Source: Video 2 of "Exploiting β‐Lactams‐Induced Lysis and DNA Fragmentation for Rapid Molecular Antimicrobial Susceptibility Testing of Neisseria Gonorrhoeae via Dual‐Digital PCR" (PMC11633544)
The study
The authors expose N. gonorrhoeae to β-lactam antimicrobials (penicillin, PEN, and ceftriaxone), follow how single cells respond, and look for responses that could serve as markers in a rapid susceptibility test.

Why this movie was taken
It is the resistant-strain counterpart of the same live-imaging experiment on a PEN-susceptible strain. It films living cells of clinical isolate 16-04-11, classed as PEN-resistant ("PEN-R" in the frame label), in medium with 2 µg/mL PEN. The cells lie between a glass coverslip and a thin agarose pad in a sealed chamber with controlled temperature and CO2. Images are brightfield/DIC, greyscale, with a 63× oil objective; there is no fluorescent marker. One field of view, one panel. Images were taken every 5 min over 3 h; frames may repeat in the file. "3 HOURS" is printed in the last frame. No scale bar is visible in the two frames seen.

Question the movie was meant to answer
How do individual cells of this strain behave over time in the presence of penicillin?

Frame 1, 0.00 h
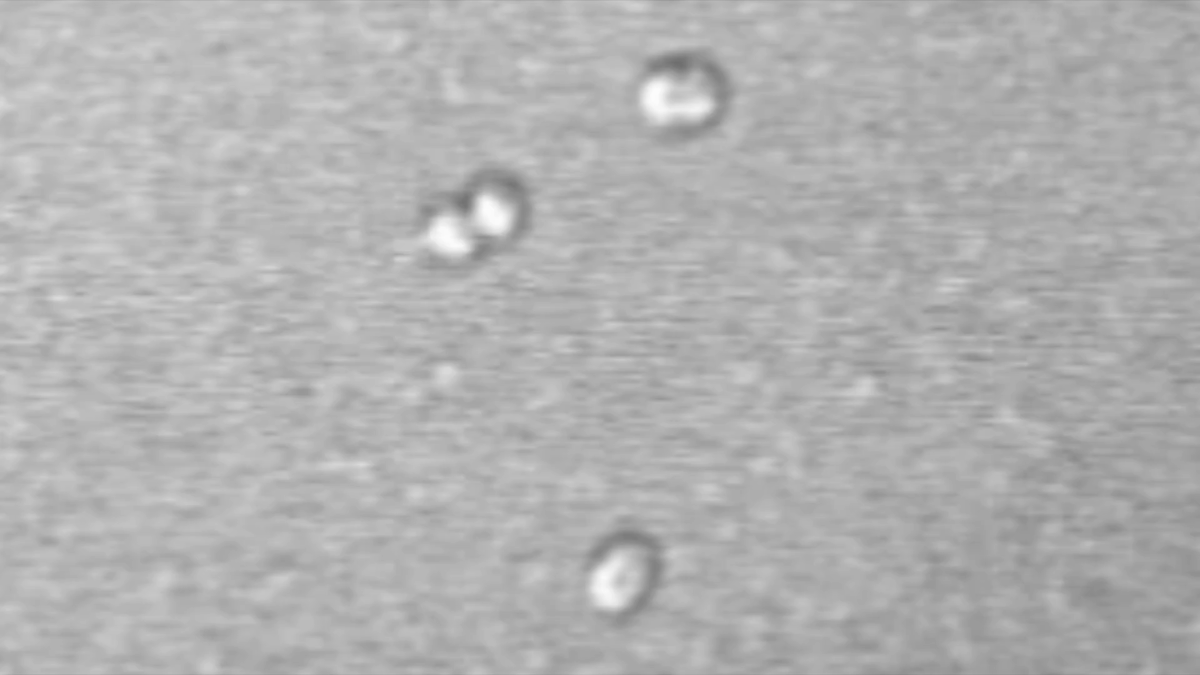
*Neisseria gonorrhoeae* is a Gram-negative coccus with a thin peptidoglycan wall between its inner and outer membranes. It lacks the MreB elongation system of rods, so it builds new wall mostly at the division septum, where FtsZ assembles the machinery. A coccus widens, pinches into a diplococcus and separates, with successive division planes typically at right angles. The transpeptidases PBP1 and PBP2 crosslink the new wall. Penicillin acylates their active-site serine, and in susceptible cells wall cutting without repair leads to swelling, blebbing or lysis. Resistant gonococci may carry altered PBP2 or PBP1, reduced porin entry, stronger MtrCDE efflux or a plasmid β-lactamase; which of these this isolate uses is not stated. The experiment asks whether its cells can keep growing and dividing in 2 µg/mL penicillin.

At the start, the few cells look intact and sit at different points in the cycle. One diplococcus has two distinct lobes with a deep cleft, so its septum is probably nearly or fully formed. A broader cell has only a shallow notch, suggesting earlier constriction, and a third is a smooth oval without visible constriction. All refract light strongly, consistent with dense cytoplasm, and none shows obvious lysis. A single frame cannot show whether they are growing.

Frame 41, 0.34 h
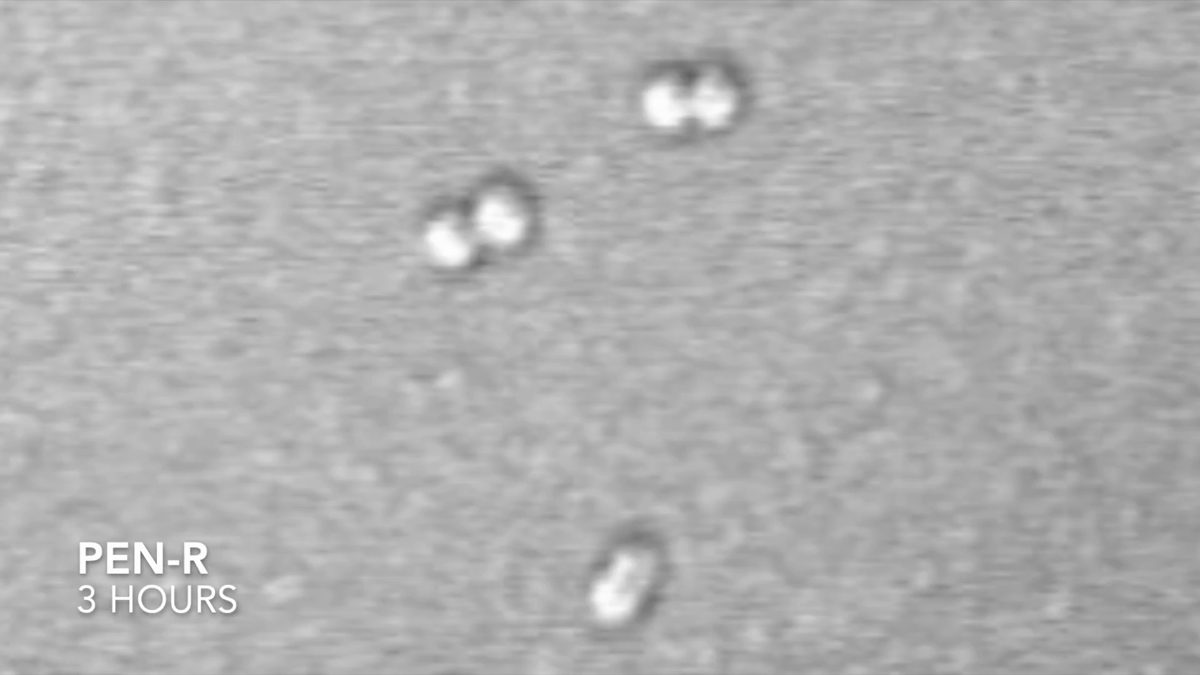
The cells keep building and remodelling wall in penicillin. The clearest case is the broad cell with the shallow notch. Its constriction deepens over the first 10 minutes, then its two halves round up and move apart, making a diplococcus by about 20 minutes. Inward furrowing needs new crosslinked septal peptidoglycan, so enough PBP2 activity probably survives the drug. In gonococci, the amidase AmiC and the lytic transglycosylase LtgC split the shared septum; balanced cutting and synthesis would explain why the furrow narrows without a bleb or burst.

The existing diplococcus keeps its paired form while its lobes enlarge slightly and their centres spread. The oval cell lengthens and, by the end, shows a faint waist, probably an early division site.

All the cells remain strongly refractile, arguing against lysis so far. Twenty minutes is still early: the notched cell may be finishing a division begun before exposure, so the oval's next steps are a better test of resistance.

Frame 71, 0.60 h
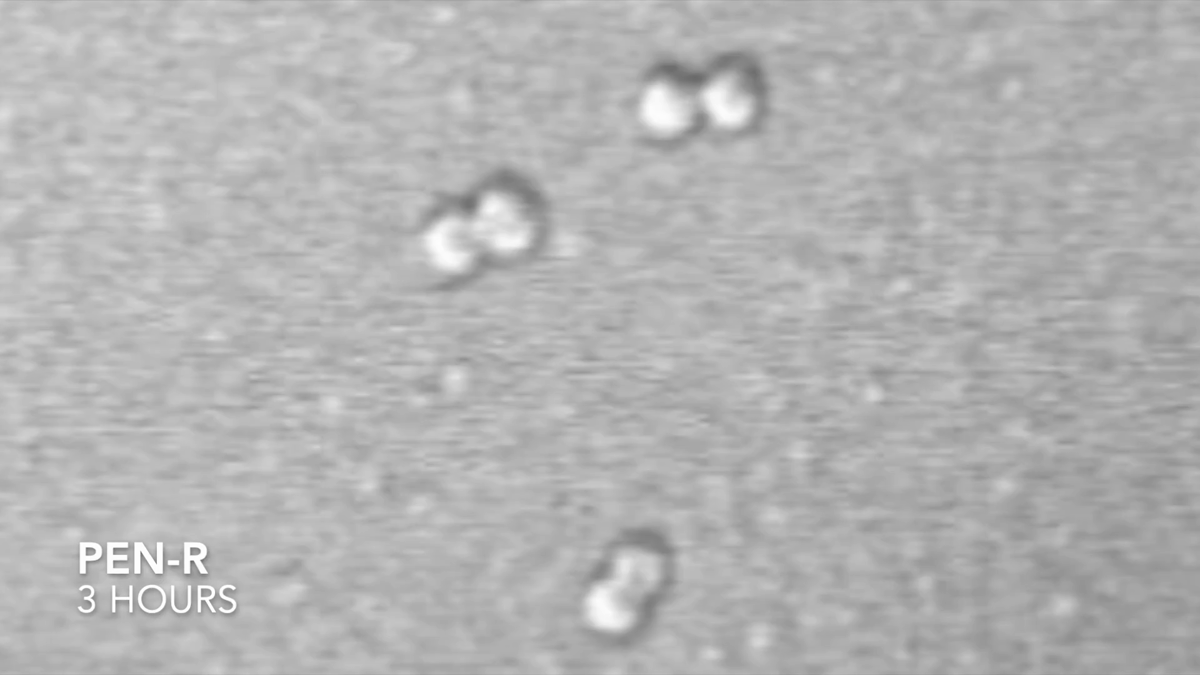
The oval cell now divides in earnest. Its faint waist deepens steadily over about 15 minutes until it becomes a diplococcus with two rounded lobes. Because no constriction was visible at the start, this furrow formed largely in penicillin, which is stronger evidence that septal crosslinking by PBP2 continues. Its division machinery could still have assembled before exposure. One lobe looks dimmer than its sister, but its outline is intact, so a tilt out of focus is more likely than leakage.

In the diplococcus farthest from it, the lobes round up and their centres keep moving apart, with only a narrow junction left. The daughters are probably splitting their shared septum while each enlarges. In the remaining diplococcus, the larger lobe broadens while the pair stays joined. It may be preparing its next division, though no clear second furrow is visible.

No cell bursts or visibly blebs by 36 minutes, so wall synthesis still appears to keep pace with cutting.

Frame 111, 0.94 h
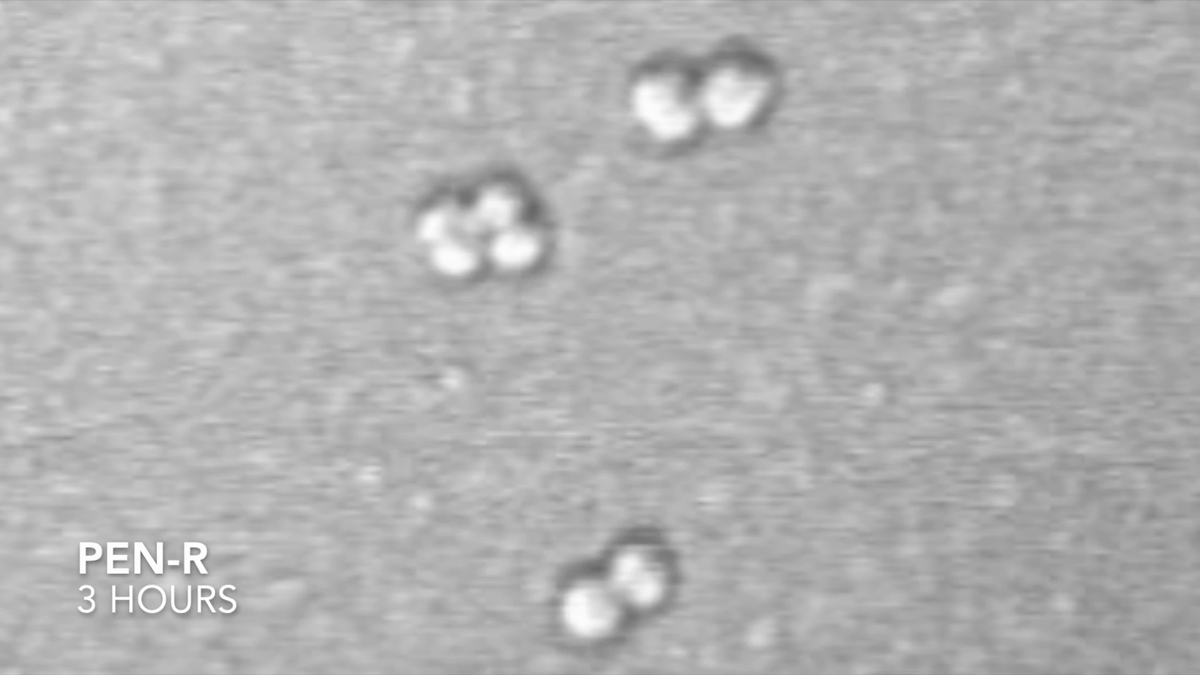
The diplococcus with the broadening lobe starts a second round of division, and both sisters cut across themselves at nearly the same time. Clefts appear at about 46 minutes, roughly perpendicular to the original septum, and by 56 minutes the pair is a compact tetrad. In gonococci, the Min system helps place FtsZ, and alternating planes produce this geometry. The sisters probably furrow together because they inherited similar cycle timing, and they stay attached because septal splitting lags behind. New furrows within existing daughters are the strongest evidence yet that septal crosslinking continues in penicillin, beyond finishing an earlier constriction.

The former oval's daughters round up and move apart. The dim lobe regains its contrast, supporting the focus or tilt explanation over leakage. In the pair farthest from it, both lobes enlarge and become less round; one has a slight indentation that may be an early furrow.

No cell lyses or visibly blebs, so growth and division still proceed without obvious wall failure.

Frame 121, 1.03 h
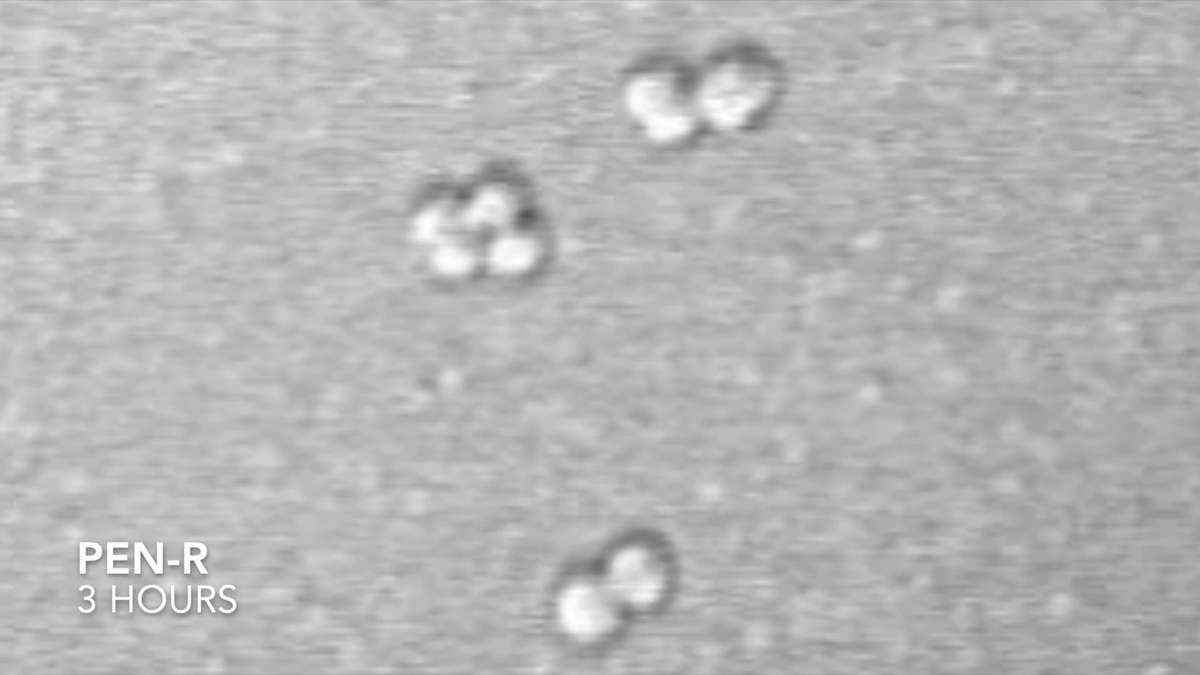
A second lineage now enters another round of division in penicillin. In the pair farthest from the former oval, the indented lobe furrows further over these 5 minutes, resolving into two unequal-looking bulges still joined along one side. This supports the earlier reading of the indentation as a division site. The new division axis lies roughly across that of the pair, consistent with alternating planes. Its sister is broad and has no clear cleft, so these two are less synchronous than the sisters that formed the tetrad, perhaps because they differ in size or in when they assembled their division machinery.

In the tetrad, the four lobes become slightly better separated around a clearer central gap, probably as septal wall is completed and begins to split. The former oval's daughters change little and may be growing before their next furrow. All the cells stay refractile, without visible lysis or blebs at about an hour.

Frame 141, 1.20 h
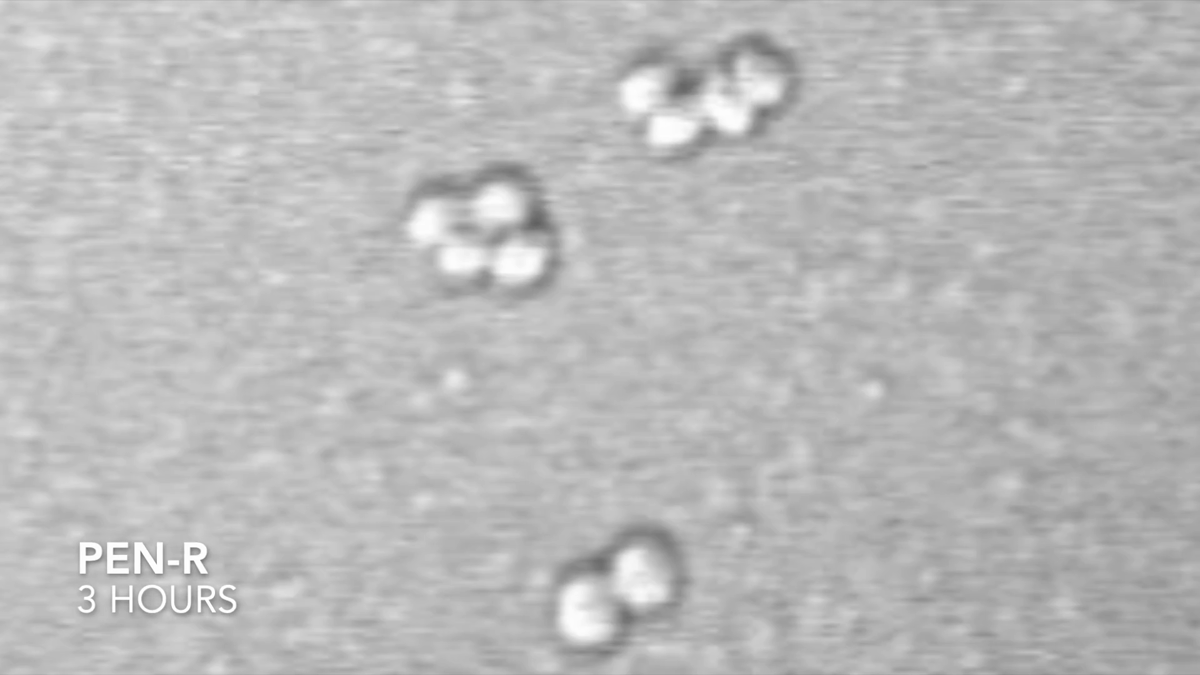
The second sister in the pair farthest from the former oval now divides, so both halves of that lineage complete another visible round of furrowing in penicillin. The broad sister shows a notch by about 67 minutes and has two distinct lobes by 72 minutes, only 5 to 10 minutes behind its sibling. The earlier asynchrony was therefore a short lag, not a drug-blocked septum. The first sister's bulges also round up and separate further. The four cells form an open zigzag rather than a compact tetrad, probably because the older septum was already mostly split before the new furrows formed, leaving a small junction on which the two pairs can pivot.

In the tetrad, the cells enlarge slightly and the central gap widens, consistent with growth and continued septal splitting. The former oval's daughters grow a little and the lower one lengthens, without a clear new furrow. The field now holds about ten lobes, all refractile, with no visible lysis or blebs.

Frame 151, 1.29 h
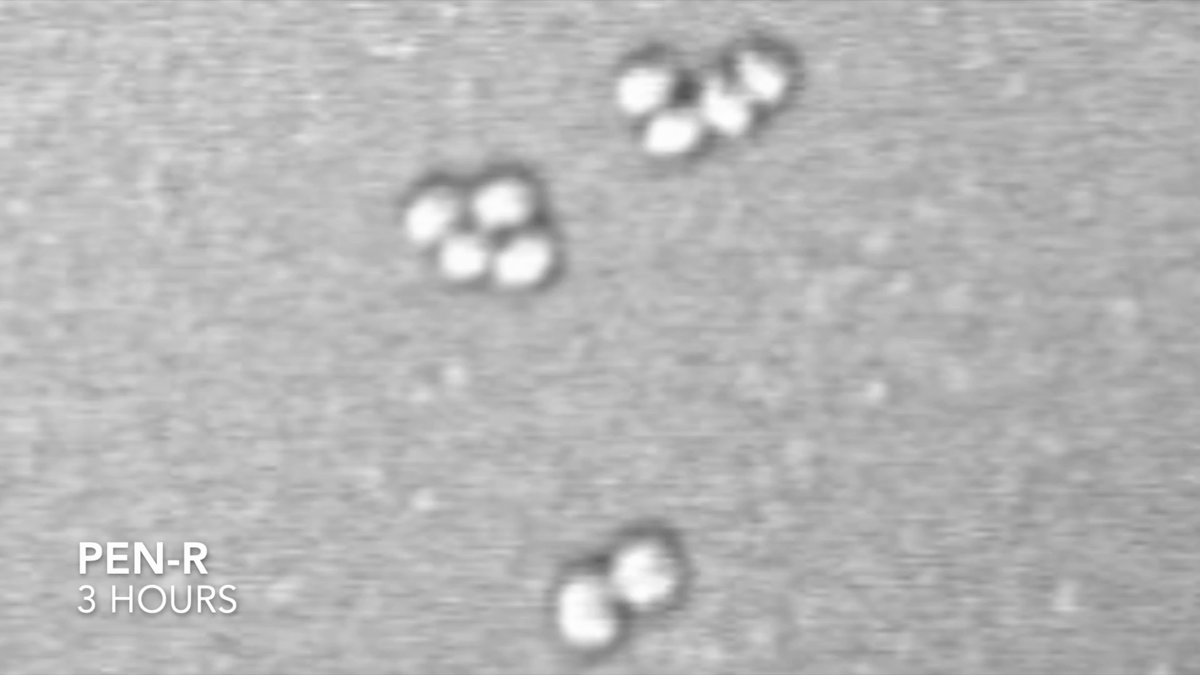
The cells spend these five minutes mostly finishing the divisions they have just made. In the tetrad, the four daughters fill out and dark junctions now separate them on most sides, where the upper pair and the lower pair were less distinct before. The septa are probably near completion, with splitting under way. Slightly sharper focus may exaggerate the gain, but the fuller lobes fit continued growth. The cells still hold their square arrangement, so they probably remain attached at small contacts.

In the zigzag, the most recently divided sister's two lobes become more distinct, supporting the earlier reading that its septum was not blocked by penicillin. The open chain itself barely changes.

The former oval's lower daughter is a little longer than wide, but neither daughter has a convincing furrow. This lineage probably lags because its last division came later. All ten lobes stay refractile, without visible lysis or blebs.

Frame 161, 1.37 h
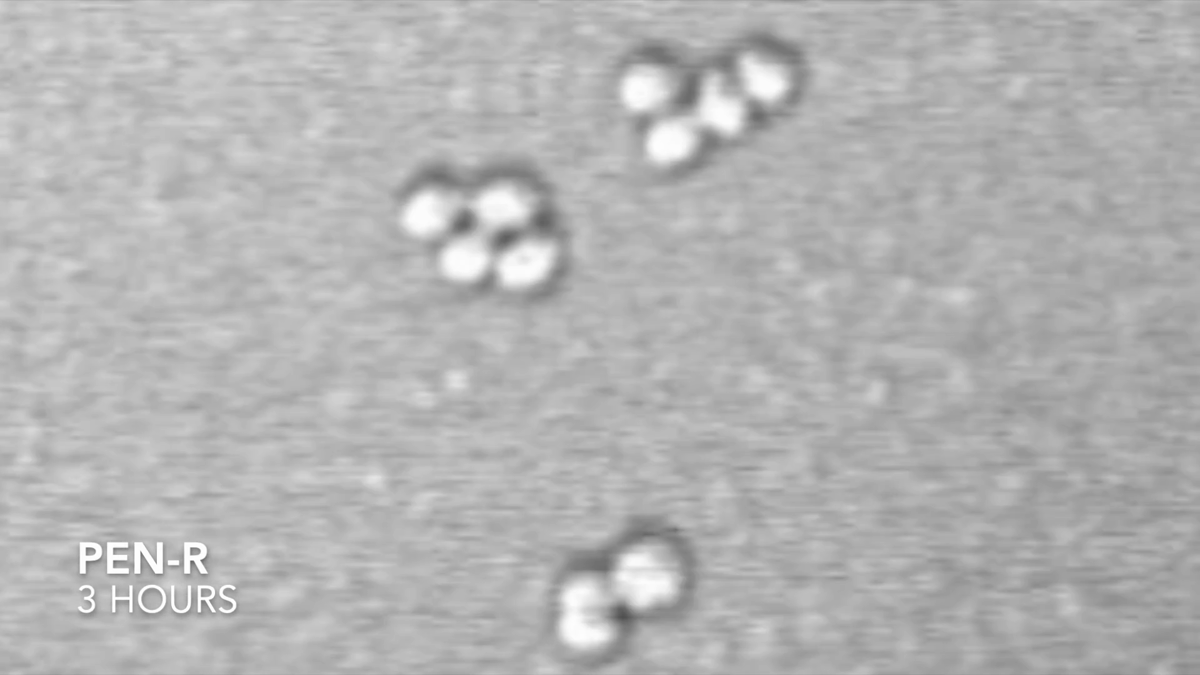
The former oval's lineage now starts its second round of division, so all three starting lineages have made new furrows within daughters while in penicillin. Its lower daughter, slightly elongated five minutes ago, now has a distinct waist between two lobes. The elongation was therefore probably growth before septation, and the lineage was late rather than arrested. This furrow comes roughly 45 minutes after its mother became a diplococcus, so septal crosslinking very probably remains active well beyond any division begun before exposure. The new axis lies obliquely across the pair's axis, broadly consistent with alternating planes. Its sister is broad but not clearly furrowed, perhaps a short lag like that seen in the zigzag.

In the tetrad, the gaps between daughters deepen, consistent with continued septal splitting. The zigzag's cells round up, while one inner cell has a small projection that could be an early lobe, a tilt or a small bleb; one frame cannot decide. No cell lyses.

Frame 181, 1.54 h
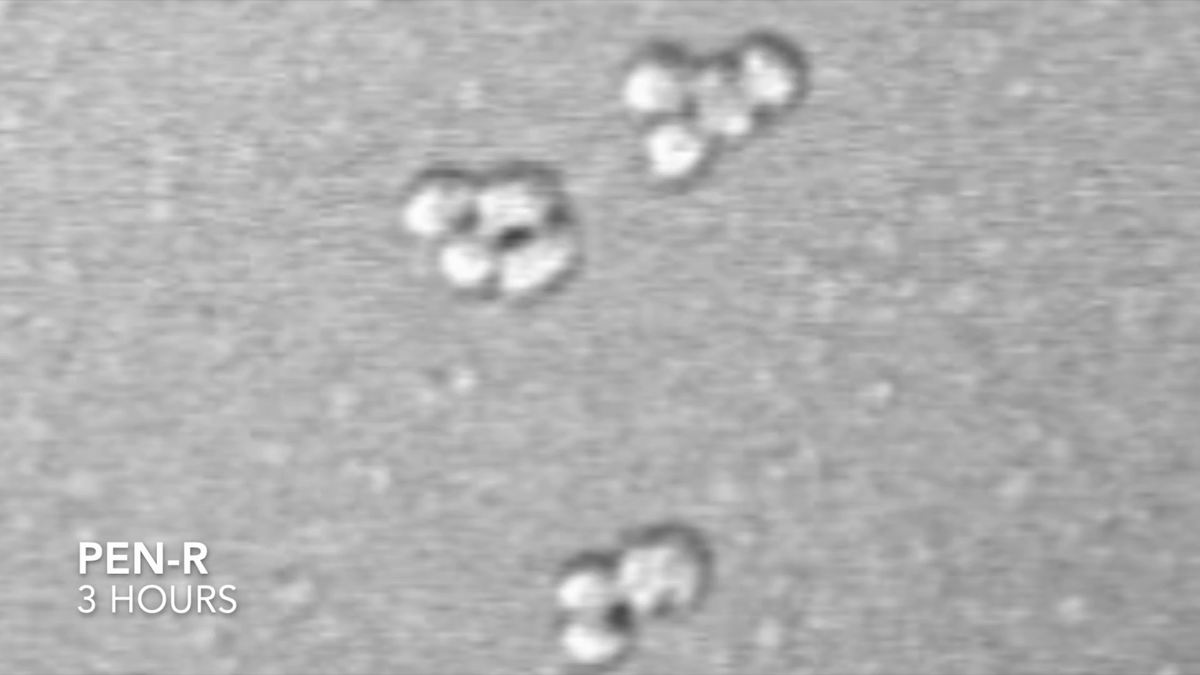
Growth now leads in the tetrad, where two neighbouring daughters lengthen ahead of their next division. One stretches steadily into an oblique rod-like oval and the other broadens, while a dark gap opens between them, consistent with continued septal splitting. Neither has a clear furrow. Gonococci lack a rod-type elongation system, so this lengthening is probably preseptal wall growth, and it implies that PBP-driven crosslinking still supports expansion in penicillin. Their two sisters grow less, so the tetrad's earlier synchrony is loosening.

In the former oval's lineage, the lower daughter's waist opens into two separated lobes within about 10 minutes, confirming that division. Its sister widens and gains a shallow notch, perhaps its own early furrow.

The zigzag's inner cell broadens and absorbs its small projection into the body, which favours an early lobe or tilt over a bleb. It looks dimmer, but several cells turn mottled together, so a focus shift is likelier than leakage. No cell bursts.

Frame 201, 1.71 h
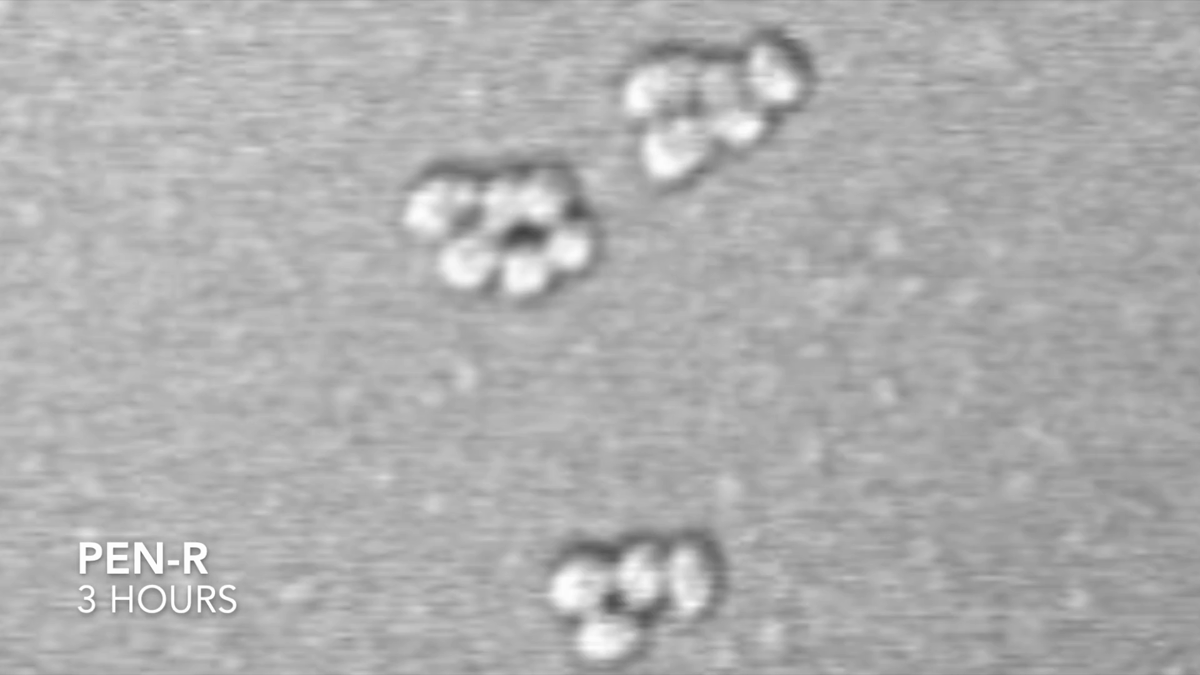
The tetrad starts its second round of furrowing since the drug was present. The stretched daughter develops a waist by about 98 minutes and becomes two rounded lobes by 103, confirming that its lengthening was preseptal growth rather than drug-induced filamentation. Its broad neighbour follows with a shallow cleft. These furrows come about 50 minutes after the ones that made the tetrad, and both rounds began in view, so at least this lineage is cycling repeatedly, which requires sustained septal crosslinking by the PBPs. The daughters stay in contact around a widening central gap, probably because they push apart while small wall junctions still hold.

In the former oval's lineage, the notched sister resolves into two elongated lobes, making four cells. Its earlier delay was therefore a lag, not a block.

The zigzag's cells mostly enlarge and lengthen. The inner cell now shows a dim upper and a bright lower lobe, which supports an early furrow over a bleb, though unequal focus leaves this uncertain. No cell visibly lyses.

